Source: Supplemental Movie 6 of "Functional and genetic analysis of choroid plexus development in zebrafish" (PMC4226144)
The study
The authors made an enhancer trap zebrafish line, Et(cp:EGFP)sj2, with EGFP in the choroid plexus epithelium (the tissue forming the blood-cerebrospinal fluid barrier). They used it to study this tissue in living larvae and to run a chemical (ENU) mutagenesis screen for genes it needs.

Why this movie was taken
It follows one live larva of the recessive mutant line cp151.2 from that screen, for comparison with a wild-type movie of the same stages. Green is EGFP, which in this line marks the epithelial cells of the diencephalic choroid plexus (third ventricle) and the myelencephalic choroid plexus (fourth ventricle). Single panel, dorsal view of the head, 20× confocal; each frame combines a z-stack into one in-focus image. Imaging starts at 54 h post-fertilization, one stack every 30 min, for 42 h. Some frames in the file are repeats. No clock, labels or scale bar are visible in the first and last frames.

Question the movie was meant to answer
How do the number, position, brightness and arrangement of the GFP-positive cells change over time in this mutant, if at all?

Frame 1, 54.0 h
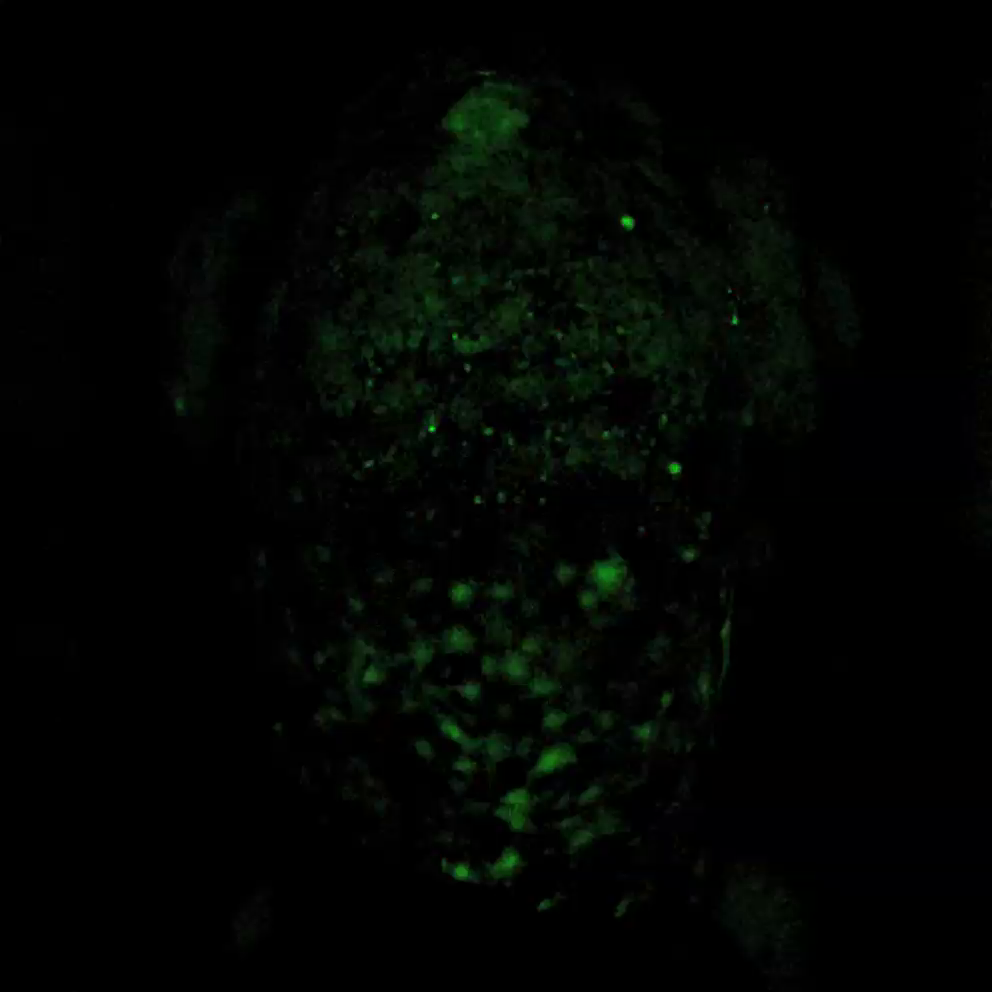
The choroid plexus epithelium is being assembled over the brain ventricles. This secretory sheet makes much of the cerebrospinal fluid, and its cells, sealed to one another by tight junctions, let selected solutes through while holding back blood-borne molecules. In zebrafish, other work shows that the myelencephalic plexus arises from the thin roof of the fourth ventricle, where dispersed cells gather toward the midline into a compact plexus by about 4 days (PMC2528000). The diencephalic plexus forms separately over the third ventricle. The movie asks whether cp151.2 mutant cells arise, persist and gather in this way.

At 54 h the hindbrain epithelium is specified but not assembled. Dozens of EGFP-positive cells lie singly or in small groups across the hindbrain roof, with dark gaps between them rather than a continuous sheet. EGFP level varies from cell to cell, so enhancer activity or reporter accumulation is probably uneven. Some cells are rounded and others drawn out, perhaps because they are moving or stretched within the roof. A midline patch at the front of the head may be the early diencephalic plexus, while the weak, grainy signal over the midbrain and eyes is probably background. Scattering is expected this early, but in the wild-type larva filmed from the same stage the labelled field is already about three-quarters as wide and denser near the midline. With one larva of each and different head tilt, that is only a hint of a mutant difference.

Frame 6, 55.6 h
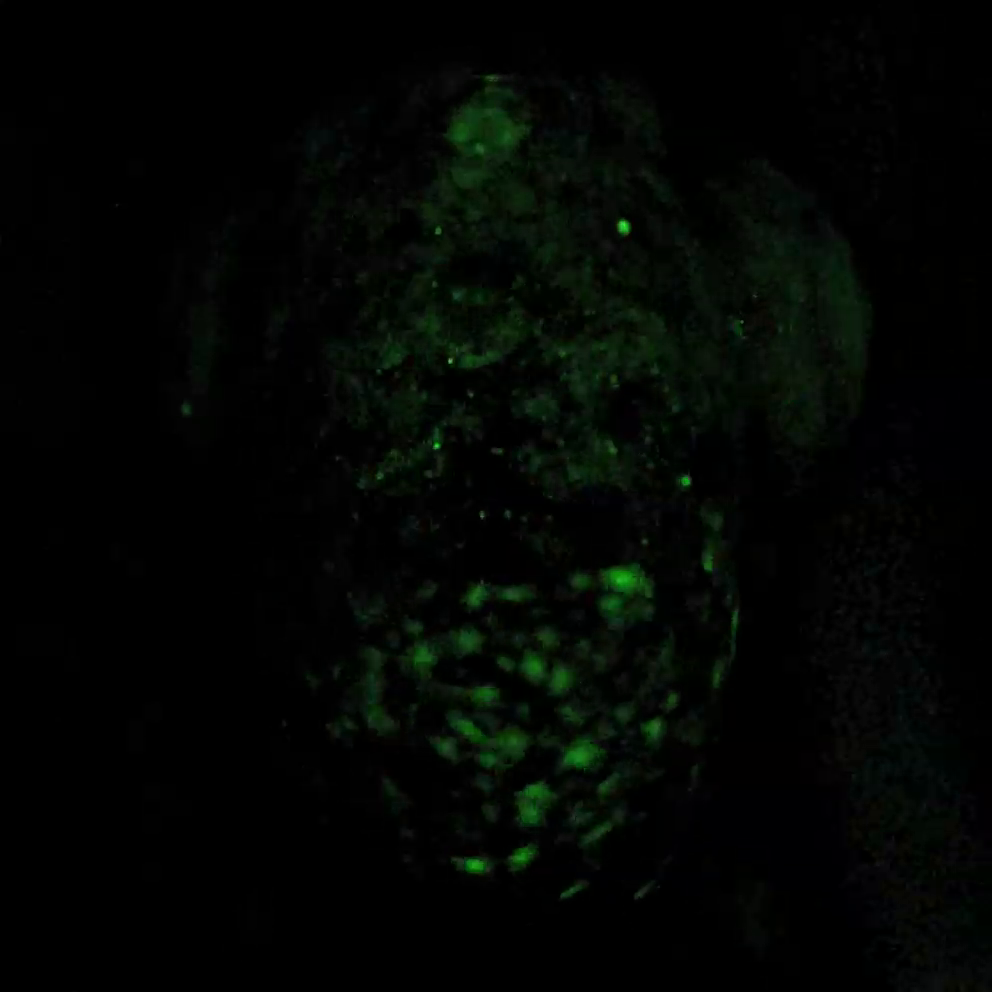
The hindbrain epithelial cells are still dispersed, but they are holding their EGFP identity and making small local rearrangements. Most of the strongly labelled cells can be followed, and they keep nearly the same neighbours, so there is no collective move to the midline yet. Near the centre of the roof, a few neighbouring cells close up into a small cluster, and two cells at the front edge become drawn out toward each other. These may be early contacts, made by crawling or by tension within the thin roof, though overlap in the projection could mimic them.

Several central cells become brighter, perhaps as EGFP accumulates, but a tilt of the head could contribute, since one eye comes further into view. The same tilt or normal head straightening could explain the slight front-to-back shortening. The diencephalic patch persists as a single midline mass. No clear loss or division of labelled cells is visible, so early survival looks intact in this mutant; 1.6 h is too short to judge gathering.

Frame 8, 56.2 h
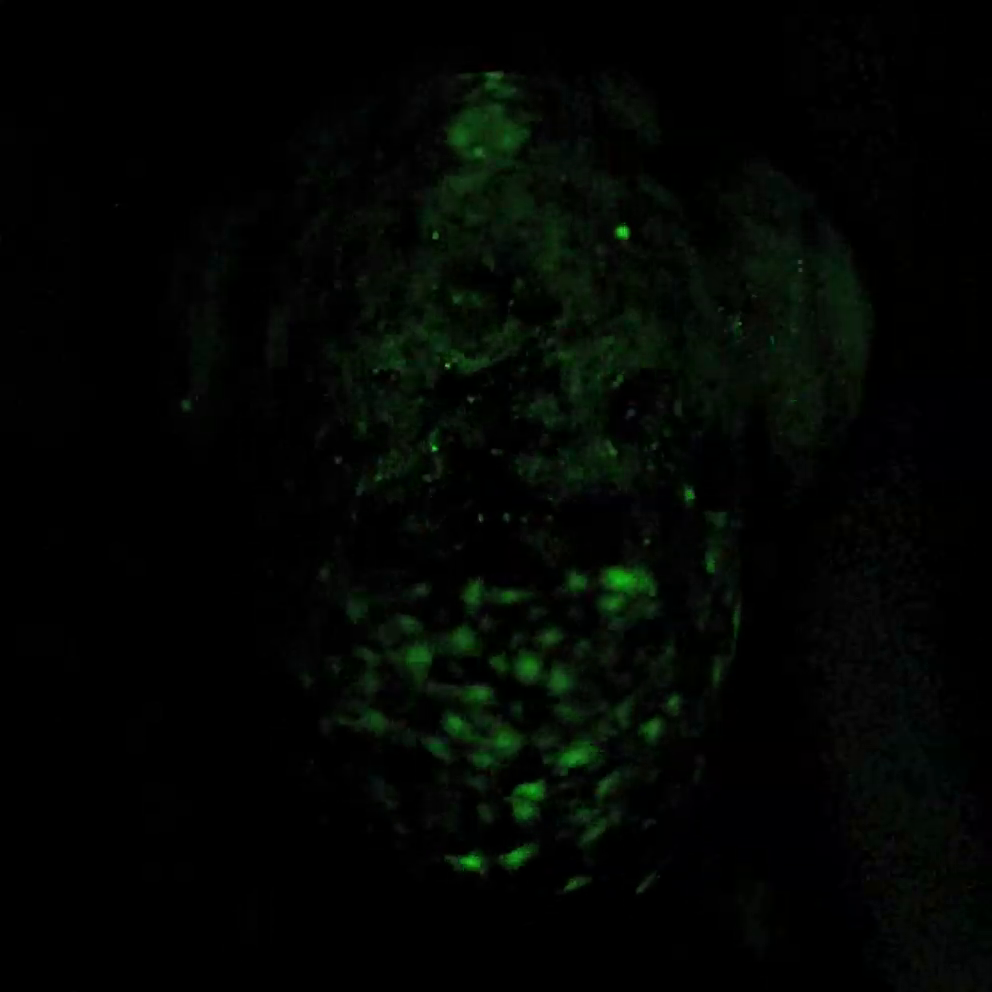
The hindbrain plexus epithelium remains a scattered population, with individual cells changing shape while the roof as a whole stays open. Most bright cells keep their neighbours: the strong group at the front edge and the paired cells near the centre barely move, while the rearmost cells sit only slightly farther forward, too little to count as convergence.

The clearer changes are local. On one flank, a diffuse lengthwise patch gives way to a slanting streak pointing inward, as if cells there are stretching or reorienting within the thin roof. A bright clump near the rear midline now shows two lobes, more likely two touching cells becoming distinguishable than a division, since no rounding or separation was captured. Small focus changes could contribute to both.

The diencephalic patch persists, with weak signal more apparent just in front of it; whether this is more epithelium or a shifted view is unclear. EGFP-positive cells are still maintained, and no mutant defect can yet be inferred.

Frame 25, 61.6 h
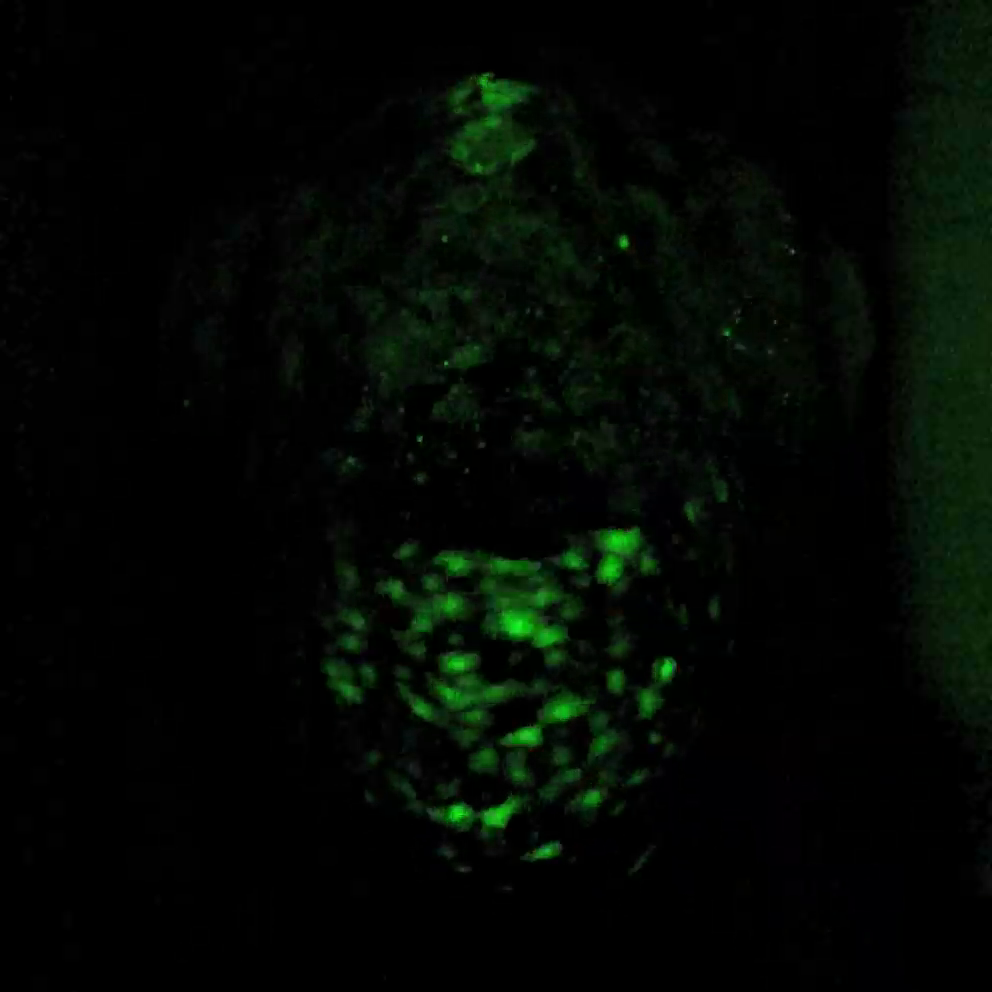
The mutant's hindbrain plexus epithelium is strengthening its EGFP expression and beginning to close up locally, but has not gathered at the midline. Cells brighten progressively and fainter ones become countable, most likely because reporter accumulates in cells already present; no clear division supports proliferation. Near the front midline, the central pair brightens most, and by 61.6 h crosswise-stretched cells nearly bridge the space between it and the front edge. This is probably early local packing, although its sharp appearance in the last hour leaves room for overlap as the roof tilts.

Elsewhere gaps remain and the labelled field keeps nearly its full width and length. Its roughly uniform forward shift, shortening the distance to the diencephalic plexus, fits head straightening better than migration.

At the forebrain midline, the signal ahead of the patch strengthens steadily, making additional labelled cells more likely than a changed view. The patch's rim also brightens, perhaps marking epithelium around a less labelled centre. Both plexus populations persist.

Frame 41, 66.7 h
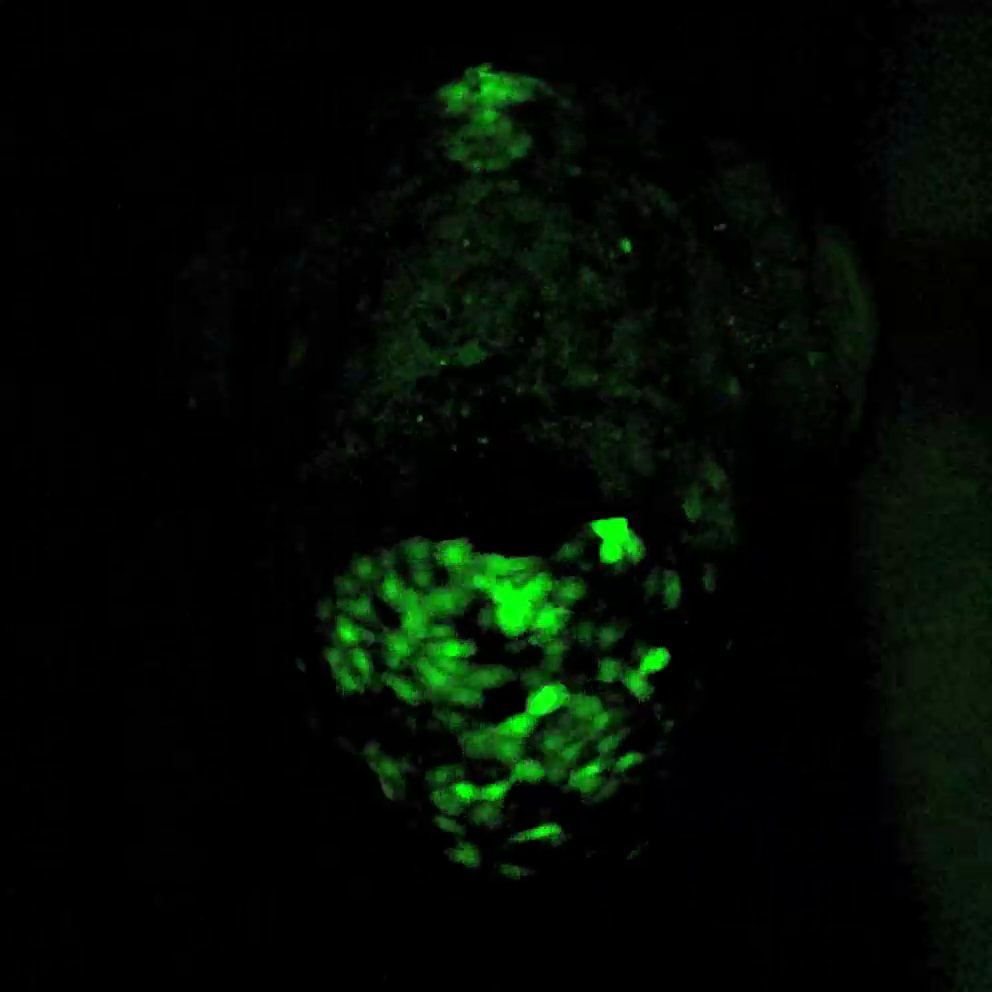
The mutant's hindbrain plexus epithelium is turning from scattered cells into a connected network, mainly by local joining rather than collective movement to the midline. Behind the centre, stretched cells link into an arc around an unlabelled gap by about 63 h; the arc persists, and by 66.7 h weakly labelled cells occupy much of the gap. Cells probably spread and form adhesive contacts within the roof while newly detectable EGFP reveals neighbours. The front-midline bridge also persists and thickens, making true packing more likely than overlap.

Joining is uneven: one flank becomes almost continuous with the centre, while the opposite flank keeps separated cells and wide gaps. Some flank cells appear around 64 h as the view shifts, so tilt may exaggerate this difference. EGFP rises most in the central cluster and also in the front part of the diencephalic plexus, and no loss of epithelium is evident.

The labelled field hardly narrows, so midline convergence is still not evident. In the wild-type larva filmed at the same stage, the field has narrowed by about a third since 54 h and is now only a little over half as wide as this one, so gathering looks late or blocked here, within the limits of one larva of each.

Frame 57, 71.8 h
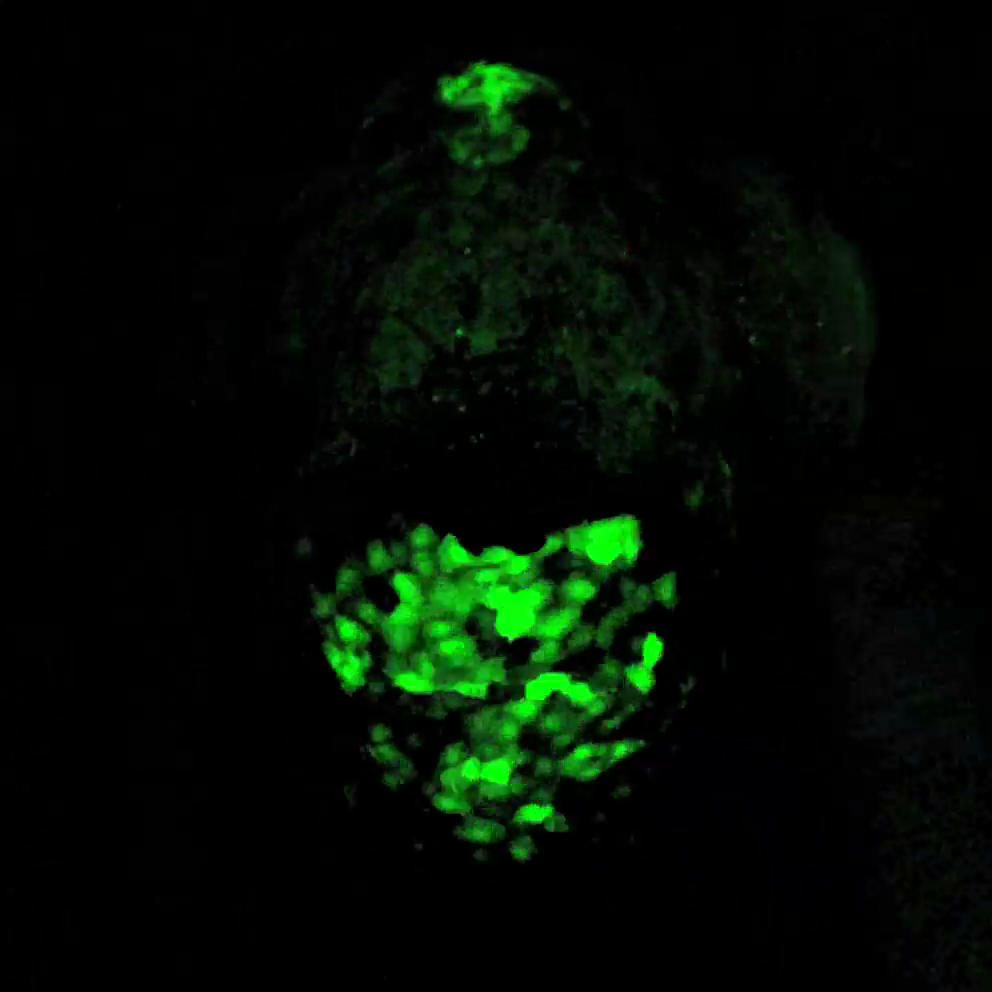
The mutant's hindbrain epithelium is consolidating its front margin into a nearly continuous edge. The strongly labelled group at the front corner, isolated at 66.7 h, widens from about 68 h and is joined to the midline cells by a thin, inward-curving band by 71.8 h. Cells along this border probably adhere and align under tension in the roof, although rising EGFP could also reveal pre-existing neighbours. The sparser flank is catching up, with cells now linked in slanting rows.

Packing is not one-way: the unlabelled space already present behind the central cluster is wide at about 68–69 h, then partly closes by 71.8 h, while the bright cells behind it change from a slanting chain to a crosswise arc. Cells therefore still seem to exchange positions or shapes. The rear cells move slightly forward, but the field barely narrows, so midline convergence remains unproven.

EGFP also rises in the diencephalic plexus, especially its front part, without clear expansion. Both populations persist, arguing against wholesale early loss in cp151.2.

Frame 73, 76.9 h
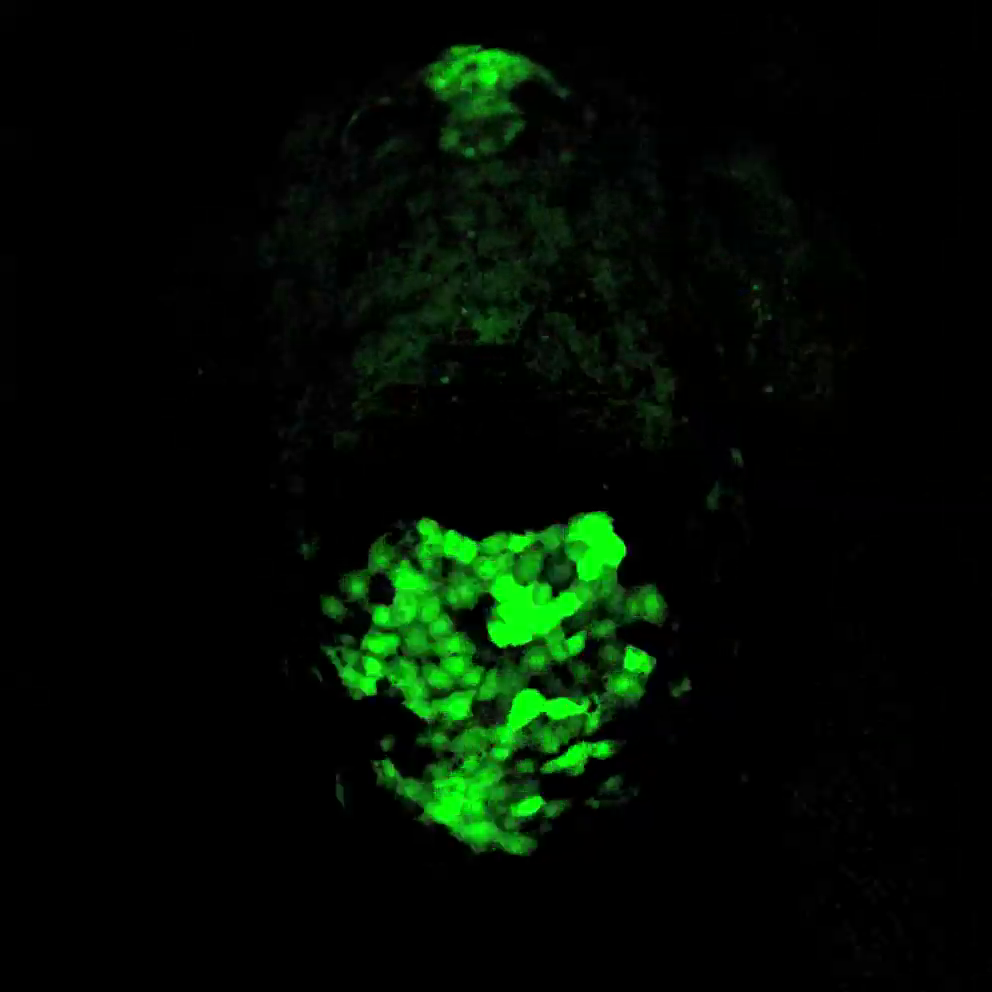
The mutant's hindbrain plexus epithelium is consolidating around its centre, with the first weak hint of narrowing. From about 74 h the strongly labelled central cluster widens crosswise as it joins bright cells on the sparser side, and it stays joined; adhesion probably holds it together, with rising EGFP adding to its apparent size. The front-corner group draws slightly inward and lengthens front to back, while outer cells on both flanks sit a little nearer the midline. That could be early convergence, but the shift is small and head tilt could contribute.

The thin front band does not persist as a clean border: by 76.9 h rounded, dimmer cells fill much of that region, which weakens my earlier suggestion of an aligned edge under tension. Gaps also remain beside the cluster, so packing is incomplete.

Ahead of the plexus, the unlabelled space separating it from the midbrain signal lengthens by about a third between 71.8 and 76.9 h, mostly as the midbrain's edge retreats forward. A swelling ventricle could do this, though tilt or loss of the weak midbrain signal could too. Rear cells appear as a dense mass only in the last hour, as the diencephalic plexus also spreads and shifts forward; a changed viewing angle or focus may explain much of both. Both epithelia persist.

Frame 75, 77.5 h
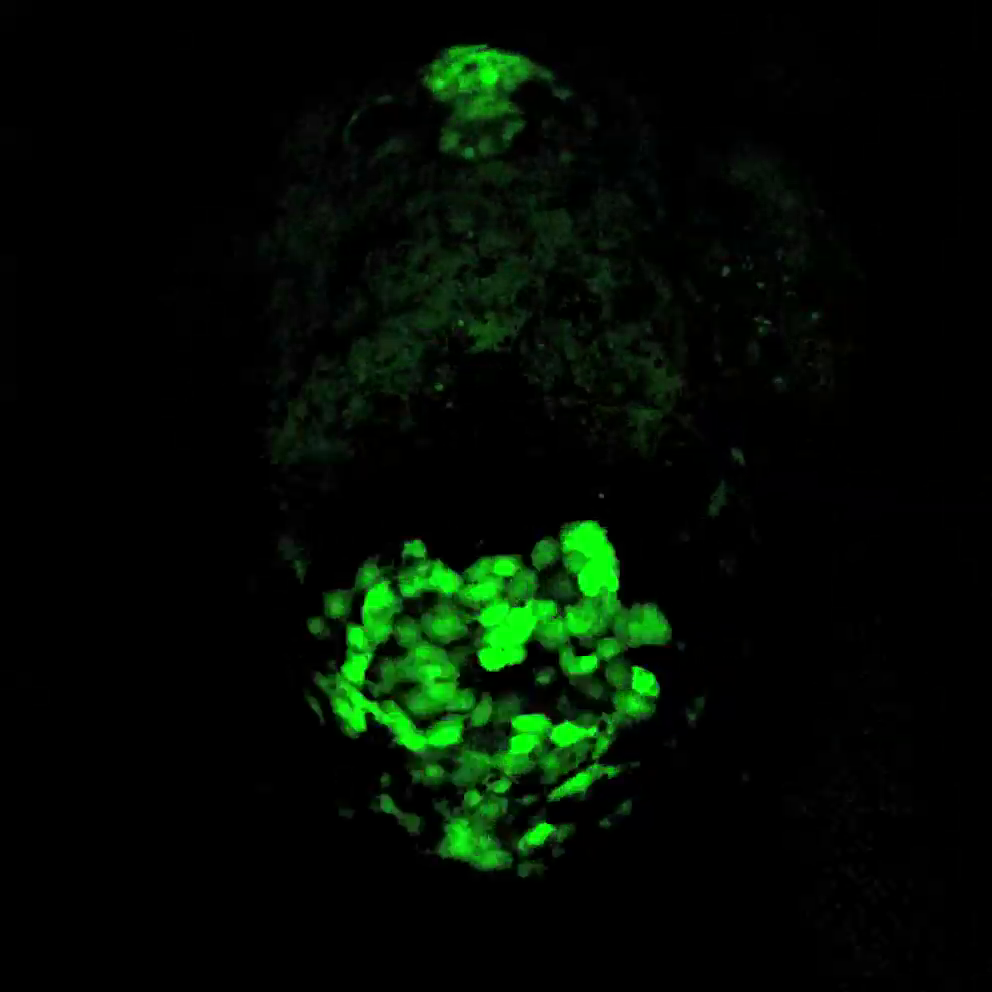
The mutant's hindbrain plexus epithelium loosens in a single imaging step, so its packing is still reversible, or partly a product of viewing angle. The central cluster loses its crosswise arm and separates into several distinct cells, with a wider unlabelled space behind it. The fused-looking arc farther back likewise resolves into about three cells. On the fuller flank, bright elongated cells now line the outer and rear borders around dimmer, rounded ones. They may be stretched along the edge of the roof, or the sheet may curve there and be seen more edge-on.

The labelled field shifts rearward and widens slightly, while the diencephalic plexus barely moves. Stretching of the roof, perhaps by ventricular fluid, could do this, but so could a tilt or focus change, which would also explain the thinning of the rear mass without cell loss. The widening undercuts my suggestion of early narrowing at 76.9 h, and the split cluster weakens the case for firm adhesion.

